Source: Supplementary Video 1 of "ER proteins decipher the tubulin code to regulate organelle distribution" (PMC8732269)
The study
The authors use CRISPR knockout in cultured human U2OS cells to ask how three ER membrane proteins that bind microtubules (CLIMP63, p180 and KTN1) affect where the ER and other organelles sit in the cell.

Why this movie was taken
It belongs to the part on nutrient starvation and autophagy. Live U2OS cells stably expressing mEmerald-Sec61β (ER marker, green) were labelled with LysoTracker Red (lysosomes and other acidic compartments; evidently the magenta spots, though the caption does not state the display colour) and starved in EBSS, a salt solution without amino acids or serum. Three panels side by side, labelled in the frames: wild type (WT, left), CLIMP63 knockout (middle), p180 knockout (right). One image per minute for about 2.5 h; the printed clock (h:min:s) runs from 00:00:00 to 02:29:00. The exact delay between adding EBSS and the first frame is not stated. Scale bar 10 µm.

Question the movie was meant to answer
Does the distribution of the ER and of lysosomes change over time during starvation, and does it differ between wild-type cells and cells lacking CLIMP63 or p180?

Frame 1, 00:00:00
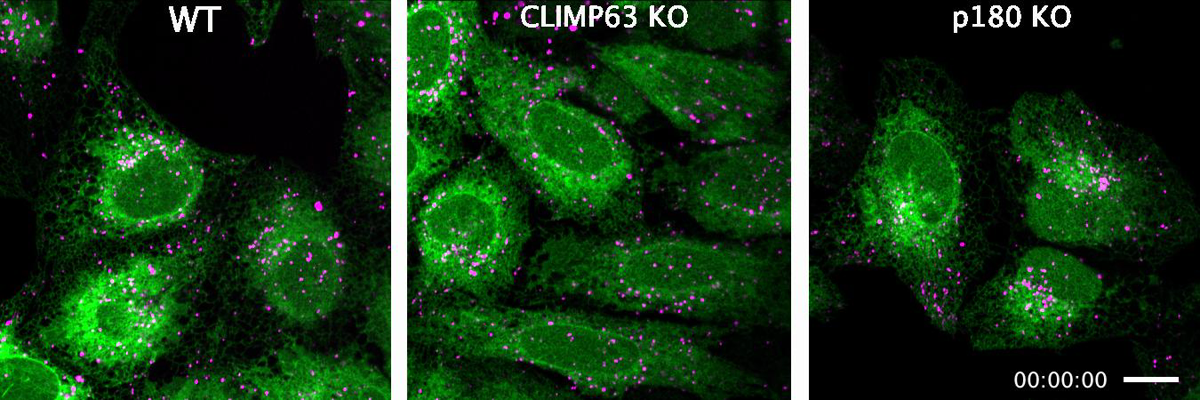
The ER of these U2OS cells is one continuous membrane, from the nuclear envelope through dense perinuclear sheets and tubule mats to a peripheral tubular network. Microtubules hold it in place, and CLIMP63 and p180 help link the two. Lysosomes, the likely identity of most LysoTracker spots, ride the same tracks, outward on kinesins and inward on dynein. In other work, amino acid loss silences mTORC1, induces autophagy and draws lysosomes toward the nucleus, where they meet autophagosomes (PMC7010707). The experiment asks whether the ER moves too, and whether either process needs these linkers.

In wild-type cells, Sec61β is concentrated around the nucleus and thins into a polygonal network of peripheral tubules. Some lysosomes crowd beside the nucleus, but many remain scattered among the tubules. In most CLIMP63-knockout cells, the ER fills the cytoplasm more evenly and lysosomes are dispersed. The rounder cells differ: dense ER already surrounds the nucleus, and in the lower left one lysosomes crowd at a dent in it, so such clustering does not need CLIMP63. The p180-knockout cells gather many lysosomes on one side of the nucleus, probably near the centrosome, where dense ER lies too; the left cell keeps a second group in its narrow peripheral extension.

These differences may reflect the lost proteins, but each panel holds few cells of varied shape. Because the delay after EBSS addition is unknown, this may not be a fed baseline.

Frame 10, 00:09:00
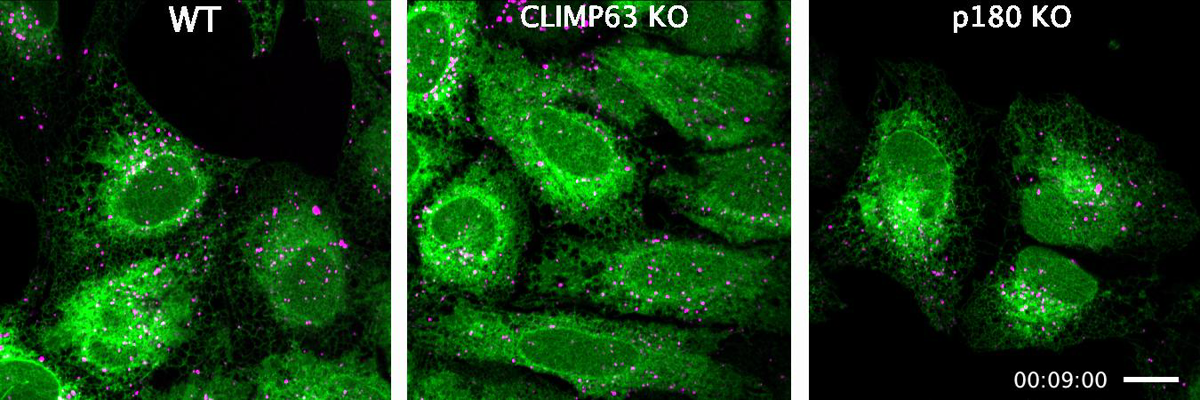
LysoTracker-positive lysosomes become fewer or dimmer in all three genotypes over these nine minutes, most strongly without p180: detectable spots fall by about 28% there and by about 12% in the other two. Lysosomes being used up by fusion with autophagosomes, or losing acidity, could do this, but so could loss of dye. Fewer spots need not mean fewer lysosomes.

The remaining lysosomes keep being redistributed. Most spots change neighbours from minute to minute, as expected for organelles on microtubules that alternate between kinesin and dynein, while a few stay put, such as one at the edge of the dense ER in a CLIMP63-knockout cell. No genotype shows a general move inward, but in the left p180-knockout cell the group in the narrow extension shrinks to about half while lysosomes by the dense ER persist. That leaves this cell's population more central, by inward transport or by selective loss of the outer spots.

In two p180-knockout cells, dense Sec61β also gathers more tightly on the side of the nucleus where lysosomes cluster, with tubules fanning outward. The ER may be drawn toward the centrosome, but a small focus change could also contribute.

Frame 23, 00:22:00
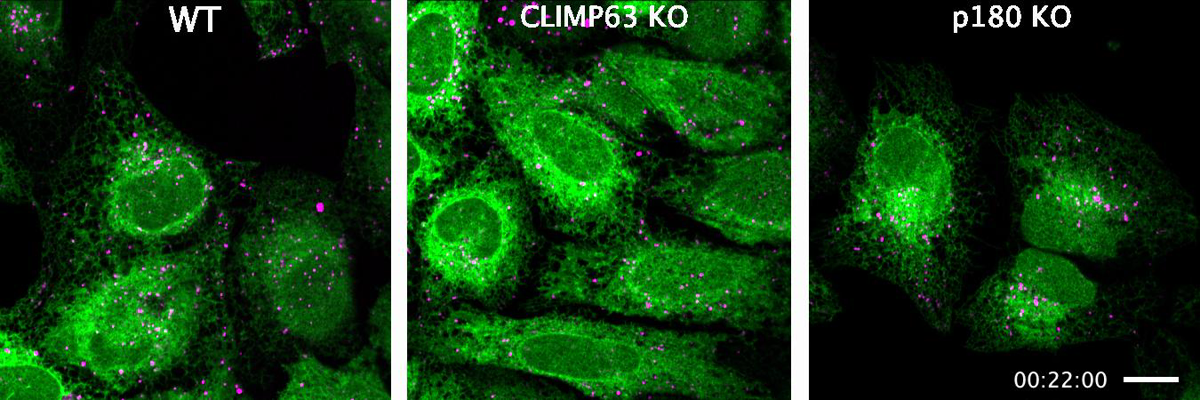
The ER is beginning to draw back from parts of the periphery in the CLIMP63-knockout cells, while their lysosomes do not follow as a group. In one elongated cell the pointed end of the ER thins and its denser edge has withdrawn about 3 µm since the start, and a gap beside it widens. In a neighbour, dense Sec61β stays around the nucleus and tubules occupy the edge. With no membrane marker, I cannot separate ER retraction from shrinkage or movement of the whole cell, which serum loss might cause. What is probably the spot that lingered at the dense ER's edge has moved into the outer tubules, so outward transport continues.

The LysoTracker decline also continues in every genotype. In the lower left CLIMP63-knockout cell, the cluster at the nuclear dent loses its larger spots, and the dent deepens. In p180-knockout cells, ER and the remaining lysosomes stay together on one side of the nucleus. Wild-type lysosomes remain both juxtanuclear and scattered, though the group beside the upper nucleus is looser. In the lower wild-type cell, dense ER dims as its nucleus comes into view, which suggests a change in the optical plane. A starvation-driven shift of lysosomes inward is still not evident.

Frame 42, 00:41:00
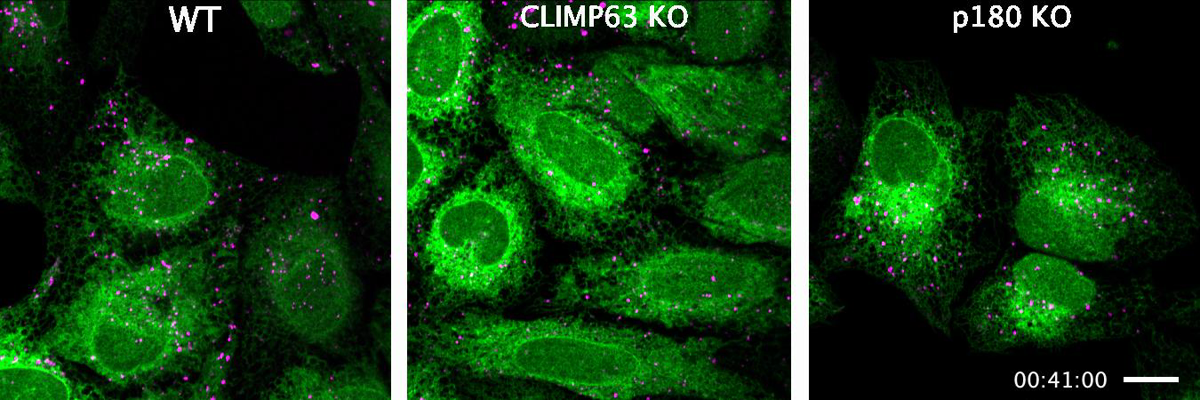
The ER keeps withdrawing from the pointed end of the elongated CLIMP63-knockout cell: its denser edge retreats by roughly another 4 µm, leaving sparse tubules and a wider dark gap. Pulling by dynein or loss of outward pull on the ER could do this, as could retraction of the whole cell, and none of these needs CLIMP63. The two rounder neighbours behave differently. Their dense perinuclear ER keeps nearly the area it had at the start, though single tubules outside it stand out more clearly, so this is at most a slight compaction. Two lysosomes stay in the dense ER of the central cell throughout, perhaps held by contact with it, while the cluster at the dent of the lower left nucleus has shrunk to a few small spots.

In the p180-knockout cells, the two organelles begin to part: dense ER stays on one side of the nucleus, but in the upper right-hand cell the lysosomes that were clustered there spread into the tubular network, and outer lysosomes begin to increase in the left cell too. In wild-type cells, some lysosomes now line the margin of the lower cell and reach toward the tip of the upper one. Outward transport therefore remains active, and starvation has not yet produced a general move of lysosomes inward.

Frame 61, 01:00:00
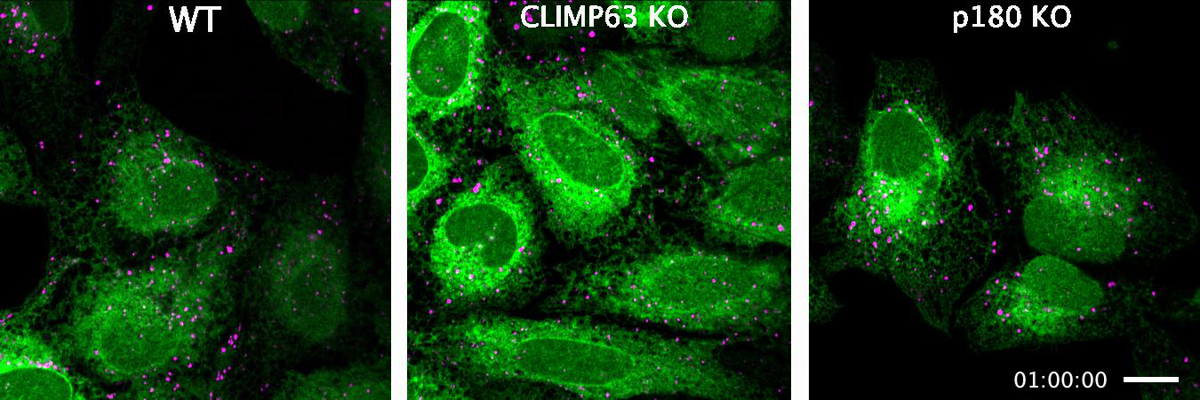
Lysosomes in the p180-knockout cells have moved outward while the dense ER stays put, so the two organelles remain parted. In the left cell, Sec61β remains concentrated beneath the nucleus and the surrounding tubules form a more open network. LysoTracker spots more than 12 µm from the dense ER rise from about 20 to about 30 by 00:45 and then hold, mostly on the side away from its neighbour; only a few reach the tubules facing it. In the lowest cell, too, lysosomes loosen from the dense ER. Kinesin-driven transport probably exceeded dynein-driven return for some lysosomes. In neurons p180 binds kinesin-1 and promotes lysosome transport into the axon (PMC8302662), but it is not required for this outward movement. Some outer spots look larger, perhaps through clustering or fusion with autophagosomes, but the movie has no autophagosome marker.

CLIMP63-knockout cells keep a dense ER collar around the nucleus in the two neighbours, while their lysosomes remain dispersed and the elongated cell's ER edge withdraws a little further. In wild-type cells, lysosomes still occupy both the nuclear region and the margins. The nuclear envelope there is less distinct, probably from a focus change, so dimmer perinuclear ER need not mean ER dispersal. After an hour of recording, no genotype shows the expected general gathering of lysosomes inward.

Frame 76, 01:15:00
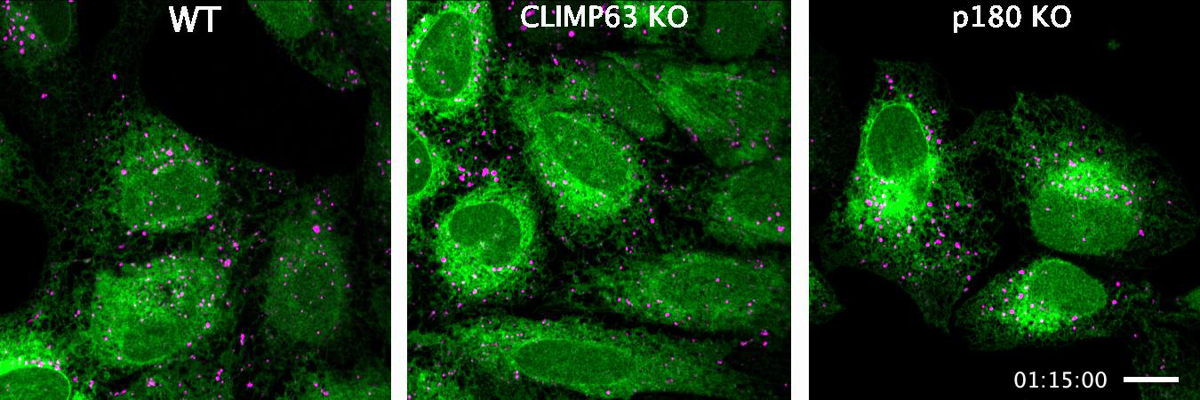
In the p180-knockout cells, the outward drift of lysosomes is not uniform: in the upper right-hand cell they rejoin the dense ER. By about 01:10, more LysoTracker spots lie in the Sec61β-rich region and along its border with the nucleus, and they remain there at 01:15. Dynein-driven return probably outweighs outward transport here, while contacts with the ER could help retain arrivals. The dense ER also looks brighter and more compact, but this appears within a few minutes, so a focus shift may contribute. The parting was therefore reversible in this cell. In its left neighbour lysosomes instead fill the tubular region between the two cells, from about 5 to 14 spots after 01:00, so the same genotype shows both arrangements.

The CLIMP63-knockout cells retain their perinuclear ER collars, and lysosomes increasingly group in the tubules between the lower left and left-edge cells. The wild-type lower cell's nuclear envelope sharpens again, supporting focus as the cause of its earlier dimming. From about 01:05 its dense ER advances a few micrometres toward the right-hand neighbour, probably as the cell body shifts or spreads; its lysosomes remain spread between centre and margins.

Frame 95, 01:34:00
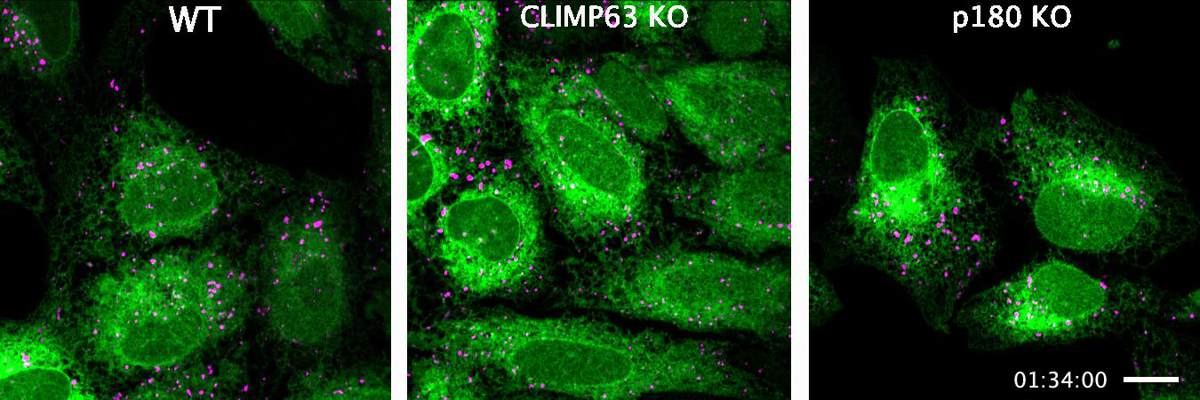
Lysosomes in the CLIMP63-knockout cells form local groups near the dense perinuclear ER, but most stay outside it, so this is not a general move inward. In the central cell, a small group forms among the tubules just outside the Sec61β collar by about 01:18 and stays there, changing shape, while a few more LysoTracker spots appear within the collar from about 01:28. The group between the lower left and left-edge cells persists. Dynein-driven arrival and capture at ER contacts could both contribute, neither strictly requiring CLIMP63. The collar stays dense, with an open tubular network outside it.

In the lower wild-type cell, lysosomes gather at the dense ER's margin on the side facing its neighbour, most densely around 01:30, and many look larger. That margin keeps advancing toward the neighbour until about 01:34, so the ER and lysosomes may be carried outward together. Clustering or fusion with autophagosomes could enlarge the lysosomes, but focus could also matter. The neighbour instead holds large spots at one end, so wild-type cells differ too.

In the p180-knockout cells, the left cell keeps lysosomes in its outer tubules, while its upper right neighbour retains many at the ER–nucleus border, so that return persisted.

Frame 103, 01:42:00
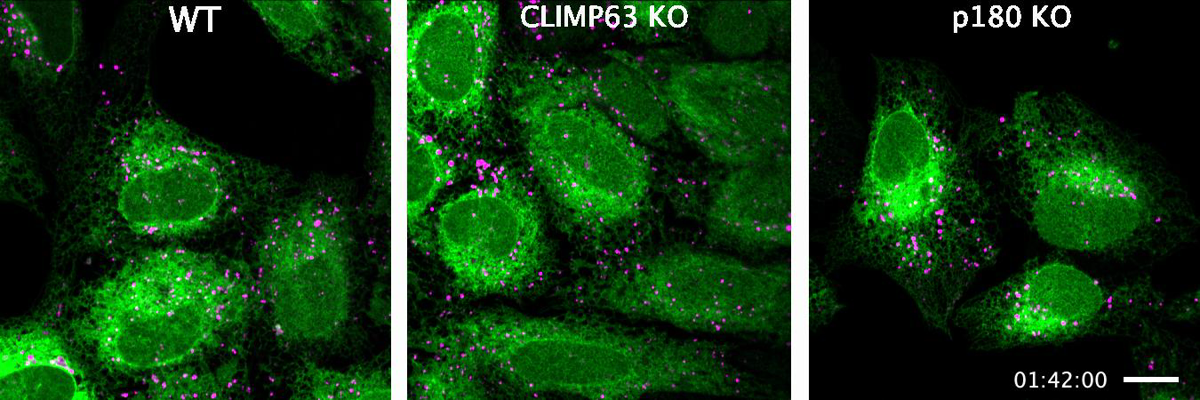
Lysosomes in the lower wild-type cell disperse again, so the gathering at the edge of its dense ER was transient. The group loosens from about 01:37, and by 01:42 LysoTracker spots are spread through the Sec61β-rich region and into the sparse tubules facing the neighbour. Motors probably carry them both ways, with no lasting retention at that edge. The neighbour keeps its largest spots at one end. After 100 minutes of recording, wild-type cells still show no sustained general move inward.

In the CLIMP63-knockout panel, large lysosomes draw into a tighter group just outside the collar of the lower left rounded cell, clearest from about 01:39. Local capture or clustering could explain this; fusion cannot be resolved. The central cell's collar looks dimmer, but its nuclear envelope blurs too, so focus is likelier than ER dispersal.

The p180-knockout cells keep their differing arrangements: outer-tubule lysosomes in the left cell, and a band at the ER–nucleus border in its upper right neighbour.

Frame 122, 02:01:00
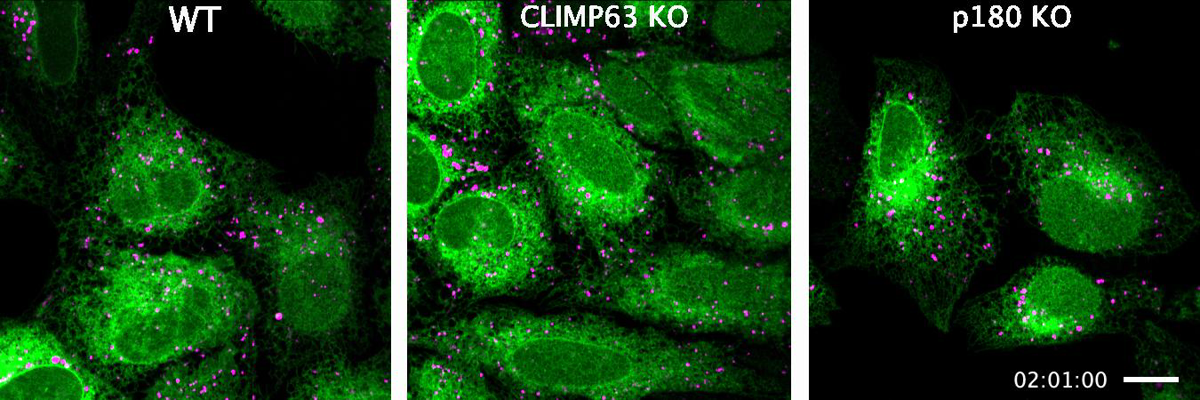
The ER between two wild-type cells is withdrawing from the gap that separates them, while the dense ER of the lower cell holds its position. The tubules and lysosomes that reached into this gap until about 01:50 begin to thin, and the neighbour's Sec61β edge moves away, so the lower cell's margin looks sharper without its dense ER drawing toward the nucleus. Tubule retraction or shrinkage of the neighbouring cell's edge could do this. The lower cell's lysosomes stay scattered through the dense ER, while others collect near the neighbour's edge. One round LysoTracker compartment, about 1.3 µm wide, appears at that neighbour's flank at about 01:50 and persists, perhaps a fused or swollen lysosome.

In the CLIMP63-knockout panel, the lysosome group shifts toward the left-edge cell and loosens by 02:01, so the clustering was reversible, and my assignment of the group to the lower left rounded cell is now uncertain. The central cell's collar sharpens again along with its nuclear envelope, supporting focus as the cause of its dimming.

In the left p180-knockout cell, lysosomes far from the dense ER fall from about 30 to 20, with little gain beside it. The upper right cell keeps its band but has more lysosomes among the outer tubules. Two hours into recording, lysosomes show local regrouping but no sustained general inward move.

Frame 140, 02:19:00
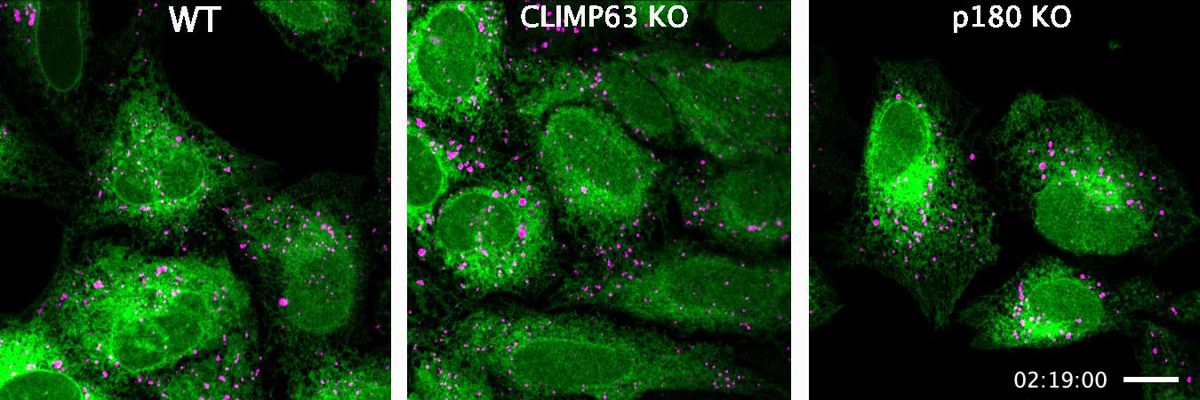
Lysosomes in the CLIMP63-knockout cells now show two behaviours side by side: stable residence in dense ER and brief clustering in the tubules. In the central cell, a large LysoTracker-positive pair or cluster stays within the Sec61β collar throughout, probably tethered or confined by the dense ER, so such retention does not need CLIMP63. Just outside, lysosomes bunch among the tubules around 02:10–02:16 and loosen by 02:19. In the lower left rounded cell, large lysosomes appear around and over the nucleus from about 02:13; those wider than 1 µm rise from about two to six, the largest near 2 µm. Fusion, swelling or inward transport could produce them, but its nuclear envelope sharpens at the same moment, so focus probably contributes.

In the left p180-knockout cell, lysosomes thin out a little further in the outer tubules, though few are gained beside the dense ER; the lowest cell keeps its row beside the nucleus.

In both left-hand wild-type cells, a Sec61β-rich seam now divides the nuclear outline into lobes. The nuclear envelope may be folding around ER, although a shifted optical plane could expose an existing fold. The gap beside the lower cell clears further, and the neighbour's round compartment enlarges to about 1.5 µm. Wild-type lysosomes still show no uniform inward move.

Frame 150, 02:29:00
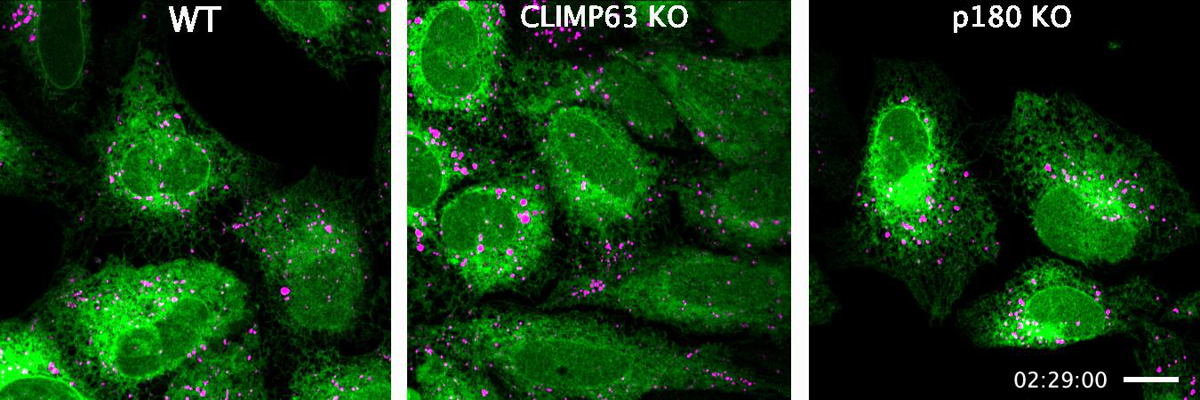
Lysosomes end the movie with only modest, cell-specific shifts toward dense ER, not the expected general gathering. The clearest is the left p180-knockout cell, where lysosomes more than 12 µm from the dense ER fall from about 17 to 12 and the rest sit closer to it. Its upper right neighbour keeps lysosomes around its dense ER with little net change. p180 is therefore not required for this association.

In the upper wild-type cell, lysosomes line the lower nuclear border more closely from about 02:24 as Sec61β brightens slightly there, but fewer line the opposite border, so they seem to change sides of the nucleus rather than come nearer to it overall. In the lower cell, slightly more lie within the dense ER above the nucleus. Dynein-driven arrival and retention at ER contacts could contribute, though ten minutes cannot show that this lasts.

In the CLIMP63-knockout panel, tubule lysosomes bunch tightly again by 02:29, away from any nucleus. Large ones stay beside the lower left rounded cell's nucleus, the largest now just over 2 µm wide, but several over it fade, supporting focus as part of that apparent gathering. With so few cells and reversible regrouping, genotype differences remain suggestive.

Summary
The ER and lysosomes share the microtubule network: linker proteins help position the ER, while kinesin and dynein carry lysosomes outward and inward. During starvation, lysosomes were repeatedly redistributed rather than moving steadily inward. In all three genotypes detectable LysoTracker spots fell by about 20–40% in the first 22 minutes, and large spots became rarer, then reappeared in the second half.

In wild-type cells, lysosomes clustered beside the upper nucleus at 00:00 were spread towards the cell's tip by 00:41. The lower cell's dense ER advanced towards its neighbour between about 01:05 and 01:34, and the tubules in the gap between them thinned after 01:50. In CLIMP63-knockout cells, ER withdrew from an elongated cell's end by about 10 µm by 01:00, while collars already present in rounder cells changed little. Their juxtanuclear lysosome cluster faded by 00:41, and local, reversible groups formed in the tubules from about 01:00. In p180-knockout cells, dense ER was one-sided from the start and tightened early. Outer lysosomes in the left cell declined, rose between 00:30 and 00:45, and declined again after 01:40; those in the upper right cell spread by 00:41 and rejoined the ER by 01:15.

The ER and lysosomes therefore often associate, but lysosomes can leave while dense ER stays. Motor balance and ER contacts probably govern this; neither was measured.

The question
The movie answers partly. Both organelles do change distribution: ER withdraws in the elongated CLIMP63-knockout cell (00:00 versus 01:00) and compacts in the left p180-knockout cell (00:00 versus 02:29), but dense ER does not compact in the lower wild-type cell. Lysosomes end nearer dense ER clearly only in the left p180-knockout cell, with slight shifts in wild type (02:29).

Genotypes appear to differ: lysosomes are more dispersed in most cells without CLIMP63, and ER is more one-sided without p180. Both differences are visible at 00:00, possibly before much starvation response, and a rounded CLIMP63-knockout cell had clustered lysosomes then. Few cells, focus drift, possible cell shrinkage or movement, and no fed or rescue control prevent attributing the changes to starvation or either protein.

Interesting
1. Large LysoTracker spots, over 1 µm, fall to about half or less in each genotype by 00:20–00:40 and later recover, nearly fully in the knockouts. The largest, about 2 µm, appear late in the lower left CLIMP63-knockout cell (02:29). Lysosomes may be consumed by fusion and later swell as autolysosomes. I am fairly sure of the fall and of these late large spots, unsure of the cause, since dye loss and focus also affect them. LC3 and LAMP1 imaging in fed and starved z-stacks, with autophagosome fusion blocked, would test this.

2. Lysosomes in the left p180-knockout cell leave a persistent dense ER patch from about 00:30, and the outer ones decline again after 01:40 with little gain beside the patch. In neurons p180 promotes kinesin-1-dependent lysosome transport (PMC8302662), so the outward movement without it is notable. I am fairly sure of the movement, unsure of its regulation or whether the outer lysosomes return or are lost. Tracking lysosomes while perturbing dynein, Arl8/kinesin-1 or ER–lysosome tethers would help, with p180 rescue.

3. The nucleus of the lower left CLIMP63-knockout cell is dented where lysosomes cluster at 00:00; the notch is deepest in the first half-hour and shallower, though still visible, by 01:15. Cytoskeletal force or the centrosome may indent it; a changed optical plane could also explain this. I am sure of the changed outline, not of real deformation. Three-dimensional imaging of lamin, centrosomes and microtubules, with nocodazole, would distinguish these.

